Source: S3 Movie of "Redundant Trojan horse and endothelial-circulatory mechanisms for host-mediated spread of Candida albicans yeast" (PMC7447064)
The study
The authors inject fluorescent C. albicans into the yolk sac of zebrafish larvae at about 32 h post fertilization and image living, anaesthetised fish to test what host cells and blood flow contribute to spread of the fungus.

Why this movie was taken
To follow macrophages and yeast at a distance from the injection site. The larva is Tg(mpeg1:GAL4) x Tg(UAS:Kaede): macrophages carry Kaede, which changes from green to red fluorescence under 405 nm light. The yeast are yeast-locked (they do not form filaments); the strain used for most experiments is far-red (iRFP). Macrophages near the infection site were photo-switched at 24 h post infection (hpi). One region of the tail was filmed by confocal microscopy from about 46 to 53 hpi (155 frames, so roughly 2.7 min apart if evenly spaced). Single panel; no clock or scale bar visible in the frames shown. The display colours (green, red, magenta) are not explained in the text; green is probably yeast and red/magenta probably macrophages, but this is unsure.

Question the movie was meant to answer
How do macrophages and yeast in the tail behave over these hours, and how do they interact?

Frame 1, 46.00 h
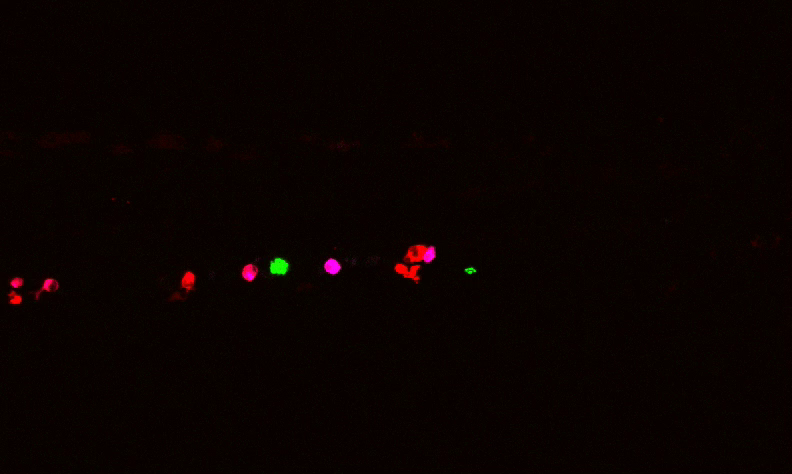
Two populations meet here in the larval tail, far from the infected yolk sac: host macrophages and yeast-locked *Candida*, which can bud but not form filaments. Macrophages normally crawl through tissue, engulf fungi and either kill or contain them. In other infections they can also carry live microbes or release them. Kaede switched near the yolk at 24 hpi acts as a birthplace tag, so a tail macrophage with switched protein probably migrated or was carried here by blood. The movie probes whether such cells hold, pursue or lose yeast.

At 46 h, roughly eight or nine macrophages (identity inferred) lie in a loose row along the tail axis, probably following a vessel or the blood-forming tissue beneath it. One signal fills all of them. A second is strong in an isolated cell, weaker in the one beside the largest yeast clump and in two rounded cells at the far end, and almost absent elsewhere. A signal common to all is probably unswitched Kaede, so the second probably marks cells tagged near the yolk. Most cells are compact, but a tight group includes a lobed, irregular cell with neither tag nor rounded form, another with a dark hollow, and a small tagged third member.

The probable yeast form two foci: a lumpy, cell-sized clump beside one macrophage, and a few tiny bodies beyond the group. Neither overlaps macrophage signal, so containment isn't evident, though an unlabelled host cell could surround the clump.

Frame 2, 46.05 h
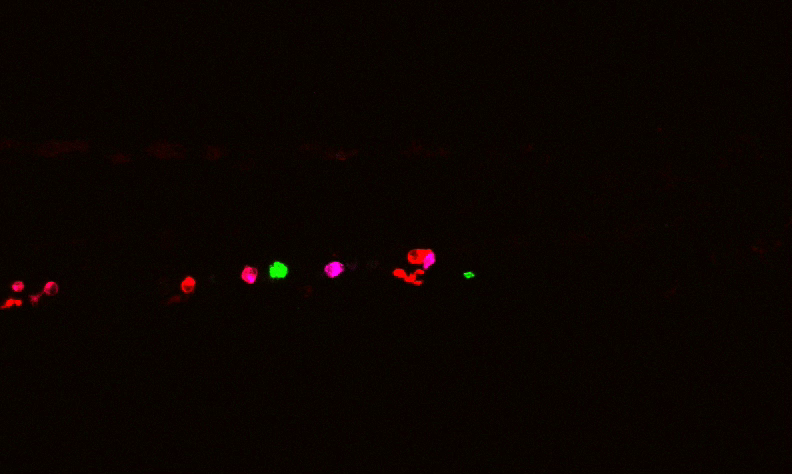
Over these first few minutes, the macrophages reshape themselves without clearly travelling: the row moves together with the faint tissue above it, so this is mostly the larva shifting. In the tight group, the lobed cell rearranges its arms into thinner projections, and its neighbour with the hollow broadens against the adjoining cell. Actin-driven protrusion and retraction could do this within minutes, as a macrophage probes nearby tissue before committing to a direction. One cell at the far end of the row also flattens and lengthens.

The probable yeast clump keeps its size and its gap from the nearest macrophage, so there is no sign of pursuit or uptake.

That macrophage shows its second signal most strongly in one patch of the body. Kaede is soluble, so switched and unswitched protein should mix, and the first signal is saturated in much of the cell; the patch may therefore just be its thickest part. No yeast signal lies there, so engulfed fungus is unlikely.

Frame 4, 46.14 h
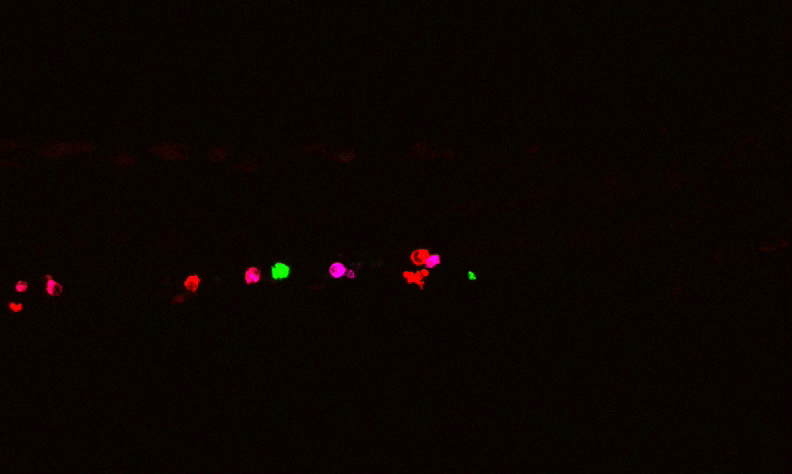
The macrophages keep remodelling mostly in place, pulling in extensions and sending out new ones, and none makes net progress along the tail beyond the shared drift of the larva. In the tight group, the lobed cell draws its outlying lobe into the main body, changing from a stretched to a compact, branched form. This probably reflects actomyosin contraction following protrusion. Its hollow neighbour rounds up around the dark space, which persists through the shape change and so is probably a real compartment: a vacuole or phagosome, or the nucleus if Kaede is excluded from it.

At the far end of the row, the flattened cell also becomes compact, while its neighbour loses a thin process and gains one on another side. The isolated macrophage between the yeast clump and the group acquires a small, hollow side body, either a new protrusion or a separate fragment moving into focus.

The yeast clump neither grows nor gains macrophage contact. The smaller yeast focus changes outline but stays put, suggesting it is lodged or held by an unseen cell.

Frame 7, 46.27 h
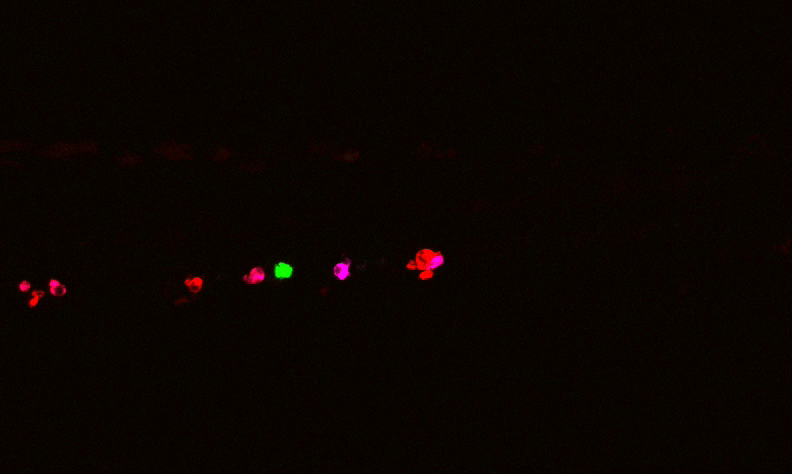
Macrophages now begin to travel as well as reshape. At the far end of the row, the formerly compact cell stretches and crawls roughly one body length toward its two neighbours, well beyond the larva's slight drift. In the tight group, the lobed cell spreads into a curved band, then draws up against its hollow neighbour until their outlines meet. Contact or overlap in depth could explain this; fusion isn't shown.

The isolated macrophage's side body joins its cell through a neck, then a process appears on another side and shortens, so a protrusion is likelier than a fragment. The macrophage beside the yeast clump extends a lobe away from it, while the clump stays unchanged: still no pursuit or uptake.

The small yeast focus elongates, then disappears between 46.18 and 46.23 h, weakening my idea that it was lodged. It may have been swept off by flow, moved out of focus or been carried by an unlabelled host cell; no macrophage signal accompanies it. Killing isn't demonstrated.

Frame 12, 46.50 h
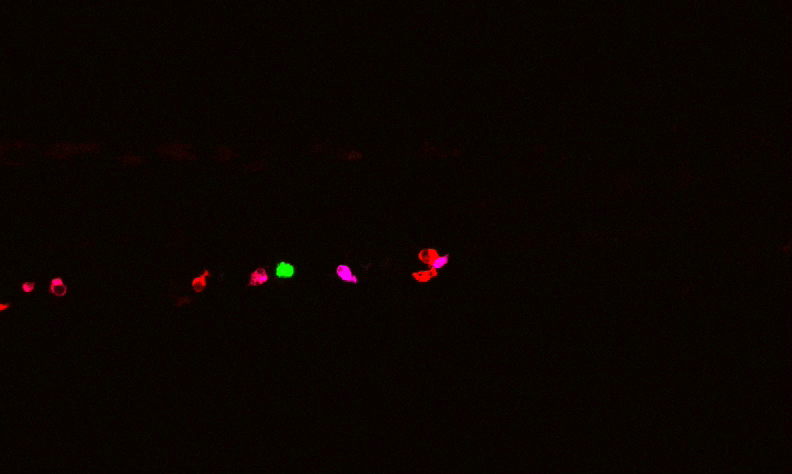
The macrophages now differ clearly in behaviour: one patrols while most of the others probe from fixed positions. The crawling cell reverses. After its approach toward its two rounded neighbours it turns round beneath them, stretches into a thin band and retraces its path to the edge of the field, covering more than two body lengths in 14 minutes while those neighbours barely move. The U-turn shows a cell re-polarizing within minutes, as in local search. It ends up further from the yeast clump, so it is not being drawn there.

In the tight group, the lobed cell sends out two slender arms, then gathers them into a single curved body and pulls clear of its hollow neighbour, which keeps its dark compartment. The earlier contact was therefore transient or only overlap in depth, which argues against fusion. The isolated macrophage rounds up, then elongates with a tapered process pointing away from the clump; this is probably front–rear polarization, although it has not yet travelled.

The macrophage beside the clump stays mottled and keeps its distance. The clump shows neither growth nor uptake, and the small yeast focus does not return.

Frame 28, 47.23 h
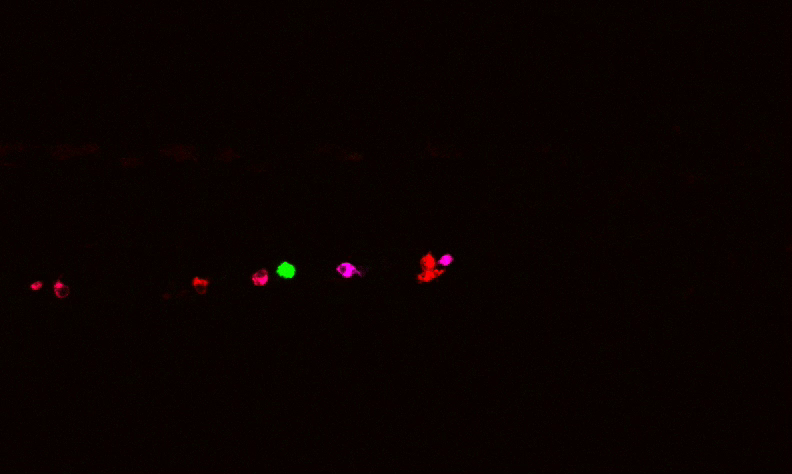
The macrophages mostly hold their stations for these 44 minutes, continuing to extend and retract. The isolated cell sends short processes out on different sides in turn, and a dark compartment becomes distinct in its body, yet it gains no ground. My earlier reading of lasting front–rear polarization was therefore premature; this looks like repeated probing without a stable leading edge.

In the tight group, the lobed cell merges in outline with its hollow neighbour, spreads into ragged arms below it, then gathers against it again. Such repeated, reversible contact suggests neighbours sharing a niche, though depth overlap remains possible. The third member rounds up and separates slightly from the pair. At the far end, the smaller rounded cell creeps toward its neighbour, while the crawler lingers at the field edge before leaving.

The macrophage beside the probable yeast clump becomes rounder without engaging it. The clump stays put with no clear growth, so budding may be slow, or an unlabelled cell may be restraining it.

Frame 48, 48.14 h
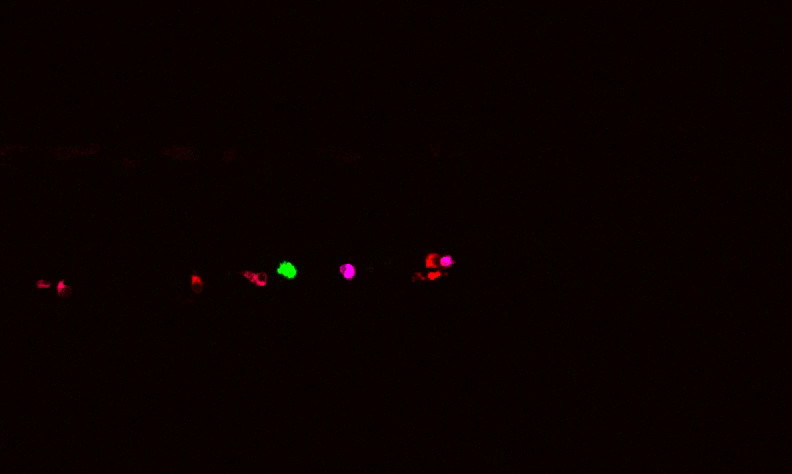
The macrophages keep sampling their surroundings from nearly fixed positions, and the one beside the probable yeast clump changes most persistently. From its rounded state it stretches over about 20 minutes and then keeps a lobe extended away from the clump, with several dark spaces in its body. These could be vacuoles or phagosomes, or just gaps between folded extensions. Its body stays close to the clump, so the polarity is neither pursuit nor clear departure.

In the tight group, the lobed cell flattens into a band beneath its hollow neighbour and gathers up. It then throws a long, thin arm toward the isolated macrophage and withdraws it within roughly ten minutes, ending as a ragged strip separate from its neighbour. Such quick reversal fits exploratory protrusion without lasting adhesion. The isolated macrophage retracts its processes and rounds up.

The clump's edge becomes more knobbly, perhaps because individual yeast shift or bud, but its size hardly changes, so growth remains unproven. No uptake or release is visible.

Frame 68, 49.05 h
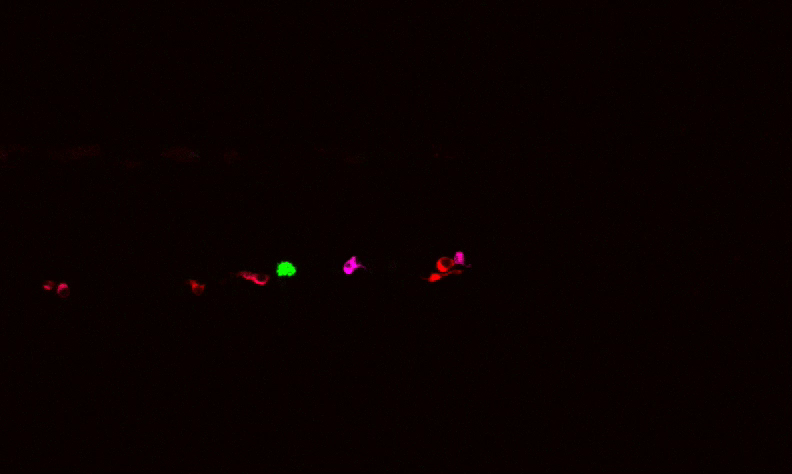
The tight group of macrophages now migrates slowly as a unit. The hollow cell and its compact third member each advance about one body length away from the probable yeast clump in 55 minutes, while the clump and the tissue above stay put, so this is not larval drift. The third member sends a tapered process ahead midway, then draws it in and narrows. The lobed cell follows less far, joining outlines with the hollow cell and stretching a thin arm beneath both. A shared path or cue could explain this; attachment isn't shown. The hollow cell's dark space persists as an almost complete ring, fitting a large vacuole or excluded nucleus.

The isolated macrophage still probes by turns, ending with a branched process toward the group but little displacement. The cell beside the clump keeps its tail pointing away, and its dark spaces now resolve into one rounded hollow near the clump, containing no visible yeast signal. The clump shows no clear growth or uptake, so its neighbours still seem indifferent to it.

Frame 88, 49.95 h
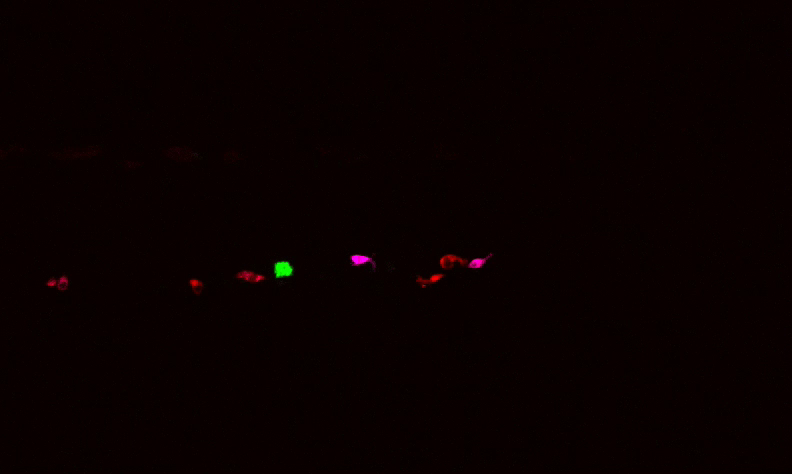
The tight group of macrophages now breaks up, so my reading of migration as a unit was premature; the three cells more likely shared a direction briefly. The third member advances steadily, about one body length further from the probable yeast clump, turning from upright to spindle-shaped with a tapered process ahead, a front–rear shape typical of crawling. The hollow cell barely advances and ends by extending a process toward it. The lobed cell withdraws its arm from beneath both within about 20 minutes, then sends ragged branches back toward the isolated macrophage. The hollow cell's ring also becomes less complete, perhaps as it flattens or turns.

The isolated macrophage throws out a thin, bead-tipped process toward the group, then retracts it as its body shifts about half a body length that way. Here probing is followed by modest travel.

The cell beside the clump loses its single hollow and becomes mottled, weakening the case for a stable phagosome. The clump shows no clear growth, uptake or dispersal.

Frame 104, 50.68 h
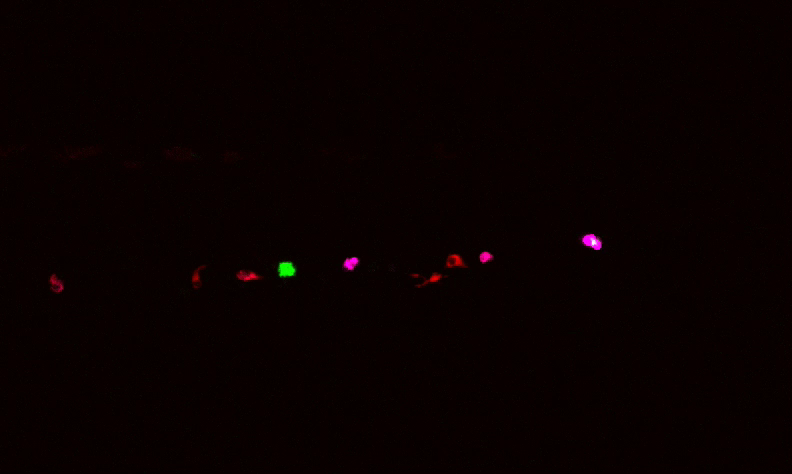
Tail macrophages gain a new arrival with yeast aboard. Between 50.50 and 50.55 h a bright, compact cell appears well beyond the tight group, its second signal nearly as strong as its first, so it was probably tagged near the yolk. In the same frame only, a fainter body with that signal lies above the hollow cell. This is probably the same cell caught in transit, delivered by blood along the upper side of the row. It then sits nearly still for five minutes and moves almost two body lengths further from the clump within one frame interval, as if loosely held.

Yeast signal lies inside its outline from the first frame. A separate yeast body keeps its place just ahead of it for three frames, so this is not motion smear, and at 50.68 h no longer shows outside. It was probably attached, then drawn in or hidden, beside yeast already engulfed.

The residents settle: the third member rounds up and nearly stops, so its crawling polarity was brief. The isolated macrophage slips back toward the clump, losing its advance. The two rounded cells at the far end, having drawn together, now share an outline. The clump remains unchanged.

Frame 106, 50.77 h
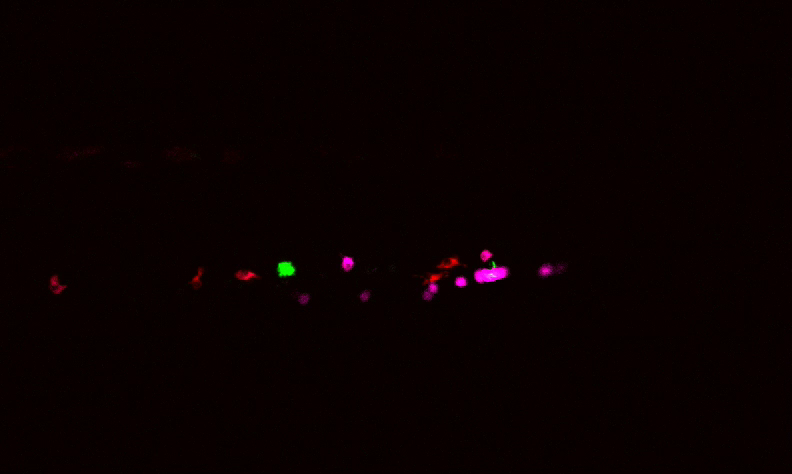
The new arrival now comes loose, probably carried along a tail vessel by blood. At 50.73 h it is still in place, rounded up as if its grip were weakening; one frame later it has left. A chain of round bodies lies just beneath the resident row, reaching from beyond the tight group back to below the probable yeast clump. This is probably one cell caught several times while the confocal stepped through depth, since all appear together as the cell vanishes, but a burst of several circulating cells is possible. If it is one cell, it travelled back past the residents within about three minutes, far faster than they crawl. The stretched, brightest image suggests a brief pause or slow roll there.

Probable yeast signal lies within that image and as a thin streak beside it. Motion between exposures could separate them, so release isn't shown.

The faint body seen when it arrived lay above the row, and this chain lies two to three body lengths lower. Two parallel vessels with opposite flow, artery and vein, would explain arrival one way and return the other, but no vessel is labelled.

The residents only reshape, with the hollow cell flattening, and the clump stays put.

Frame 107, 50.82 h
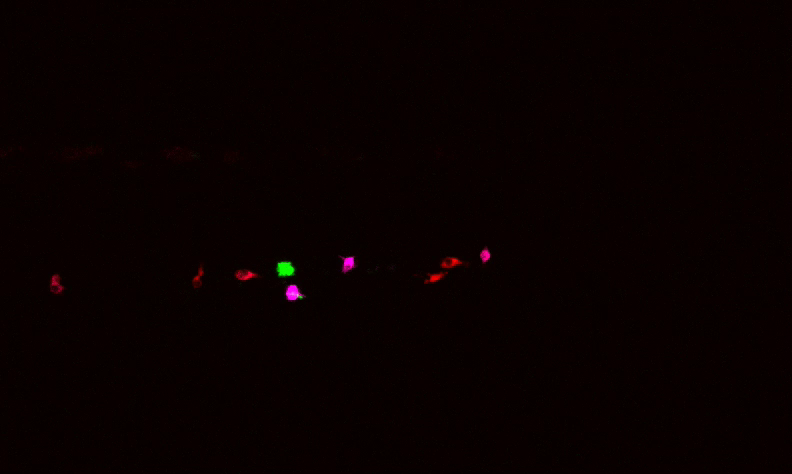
The mobile macrophage catches again, just beneath the probable yeast clump, and still carries its probable yeast. The chain of bodies has gone, leaving one bright, compact cell about a body length beyond the chain's faint end. This supports one cell imaged repeatedly in transit rather than a burst of cells. So swift a passage followed by an abrupt stop fits blood transport and re-adhesion to a vessel wall.

A short tapered tail now points back along its route, perhaps a trailing tether. A small yeast body lies at the tail's base, partly within the cell outline, and more yeast signal lies inside the cell, so the cargo stayed with its carrier and release looks less likely. The cell's second signal keeps the same high proportion as before the transit, which also argues that this is the same macrophage.

A gap of about two body lengths separates the centres of carrier and clump, so this stop may be chance rather than recruitment. The isolated macrophage turns angular with short processes; the other residents barely shift.

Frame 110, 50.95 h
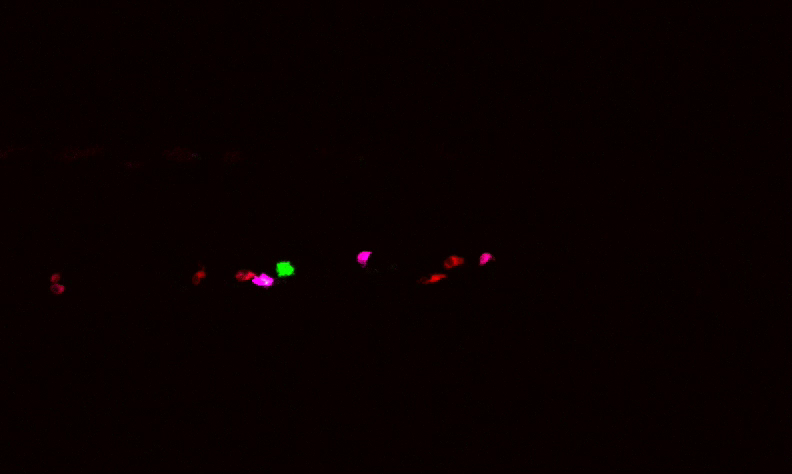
The carrier macrophage now moves under its own power, meets the probable yeast clump and passes on without taking it up. It closes the gap within about three minutes, slides along the clump's lower edge as it flattens, then pulls free. It ends against the resident macrophage beside the clump, about two body lengths from where it caught. This gradual, curving path with changing shape suggests crawling, although slow rolling remains possible. The tail trails behind and is drawn in, so it was probably a retracting rear rather than a tether.

The cargo signal shifts from the tail base to a spot within the cell outline, favouring an engulfed yeast over one loosely attached, although overlap in depth could look the same. The clump keeps its size, so neither capture nor transfer is evident; contact with both structures may simply follow a shared path.

Meanwhile the isolated macrophage stretches, then advances about one body length toward the former group before rounding up, regaining the ground it lost.

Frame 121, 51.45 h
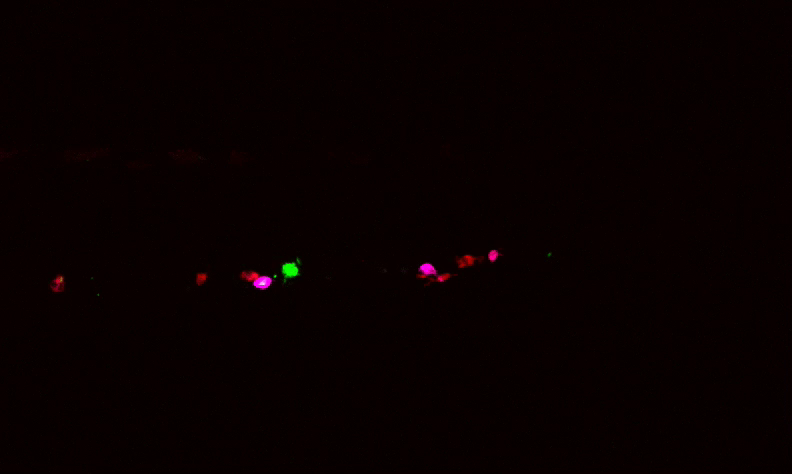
The probable yeast clump, until now inert, starts to fray. A thin projection appears on its edge at about 51.14 h, a separate speck sits between clump and carrier from 51.18 h, and by 51.45 h short fragments ring it while its core shrinks slightly. Because yeast-locked *Candida* should not form filaments, these are probably loosening yeast, short chains, or debris from yeast or an unseen host cell. Scattered specks also appear briefly along the tail in both directions, as if swept through, though their origin in the clump isn't shown.

One speck stays. At 51.23 h it lies at the edge of the paired outlying macrophages, and from 51.41 h it is within one cell's outline and moves with it. This is the first probable capture of yeast by a resident, although depth overlap can't be excluded.

The carrier rounds up beside the resident macrophage and keeps its cargo. Its earlier contact might have disturbed the clump, but timing alone cannot show that.

Meanwhile the isolated macrophage makes its first long run, crawling about four body lengths in roughly 15 minutes and stopping against the lobed cell, whose branches had reached toward it. It thus travels away from the fraying clump.

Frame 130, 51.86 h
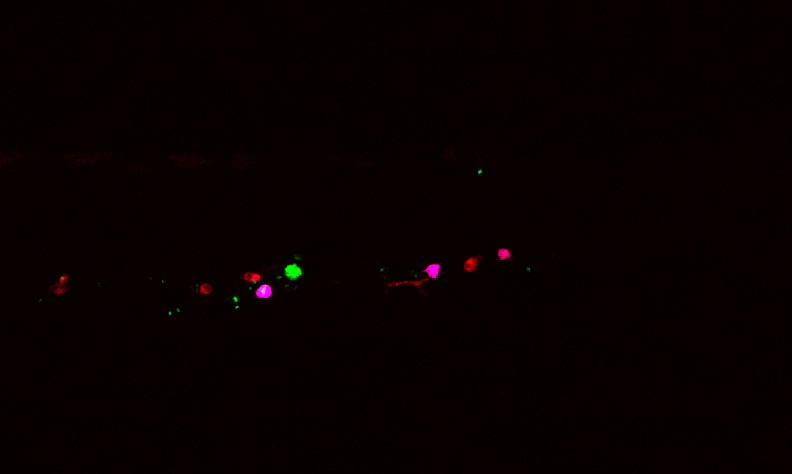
Small probable yeast-signal particles now pass through the tail repeatedly, and some appear to lodge. Specks come and go within single frames on both sides of the clump: four surround the third member at 51.64 h, and one lies well above the row at 51.86 h. Such appearances fit particles carried by flow, as single yeast or fungal debris. One beneath the carrier remains near its position for the last two frames, so it may have stuck. The clump keeps its ring of fragments but its core does not visibly shrink, which weakens my suggestion that it is the main source.

The carrier briefly pushes a protrusion toward the clump at 51.59 h and withdraws it within minutes, possibly probing the fragments; no uptake is evident. It then rounds up slightly farther away, still holding its cargo signal.

The lobed cell stretches into a thin, branched strip back toward the clump, while the isolated macrophage stays against its other end. The hollow cell rounds up and regains its ring. No macrophage migrates toward the specks.

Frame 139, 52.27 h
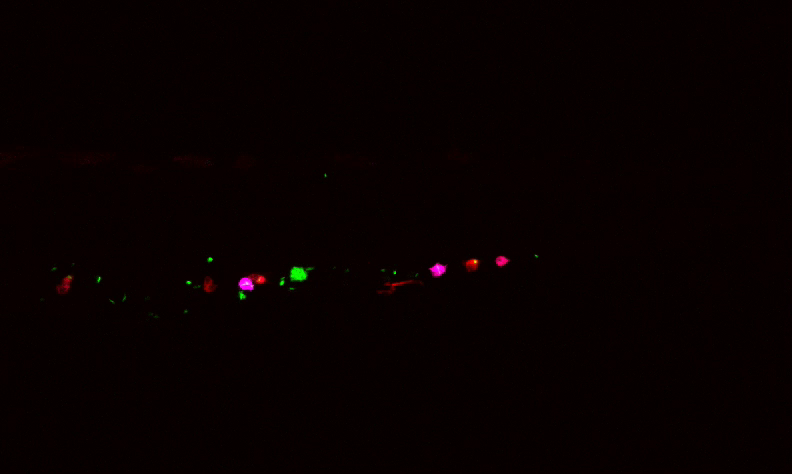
Resident macrophages now start taking up yeast as a burst of particles reaches the tail. Particles outside the clump double from 13 to 26 between 52.00 and 52.05 h, within one frame interval, so they are delivered rather than budded. The hollow cell shows yeast signal within its outline from 52.05 h, the isolated macrophage a short rod inside its body from 52.09 h, and the macrophage beside the clump a faint spot from 52.14 h. All three keep the signal to 52.27 h as they change shape, and the outlying pair keeps its earlier spot. Capture of passing yeast is likelier than chance overlap, though depth isn't shown and killing can't be judged.

Other pieces lodge between the clump and its neighbour and beneath the carrier, holding position over several frames. The clump core barely shrinks, so its contribution remains unclear. High above the row, a streak at 52.09 h and a compact body at 52.18 h suggest separate passages, probably in another vessel.

The carrier flattens beneath the clump's neighbour and emerges on its far side with cargo aboard. The neighbour's spot appears as they slide past each other, so transfer is possible, but a free particle also lay between them.

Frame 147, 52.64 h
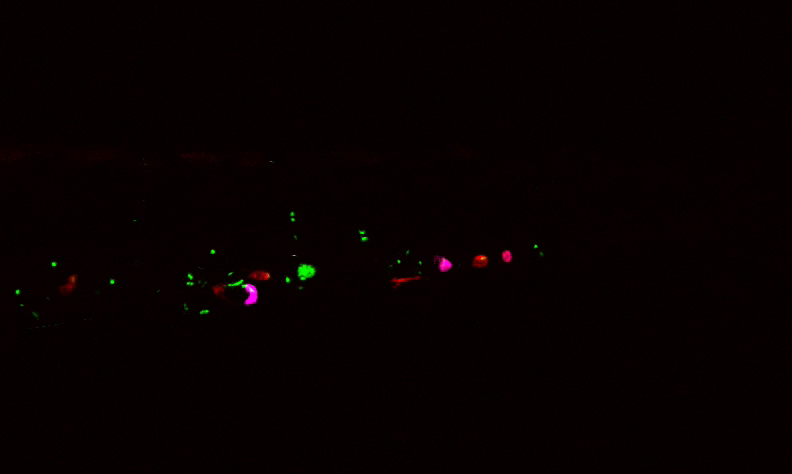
The carrier macrophage may be losing its yeast. Its cargo stays within or on its body until 52.50 h, then lies toward one end as the cell elongates. By 52.64 h the cell is a crescent opening away from the clump: yeast signal remains inside its upper tip, and a long, thin yeast body extends from that tip across the opening. This could be expulsion by a still intact macrophage, a rare event seen for *C. albicans* in cultured macrophages (PMC3430864), but engulfment of a newly arrived chain, or overlap, would look similar.

More particles lodge around the carrier and the macrophage on its far side, while close pairs appear above the row, either budding yeast or one yeast caught twice. A streak at 52.50 h fits flow. The elongated fragment at the clump's edge stands apart at 52.41 h, touches it again at 52.45 h and changes angle afterwards, as if tethered and swinging rather than clearly shed.

The residents hold what they took up. The hollow cell flattens but keeps its yeast spot in every frame, and the isolated macrophage and the clump's neighbour keep theirs, which strengthens the case for engulfment. The lobed cell draws in its lower branch; the others mostly hold station.

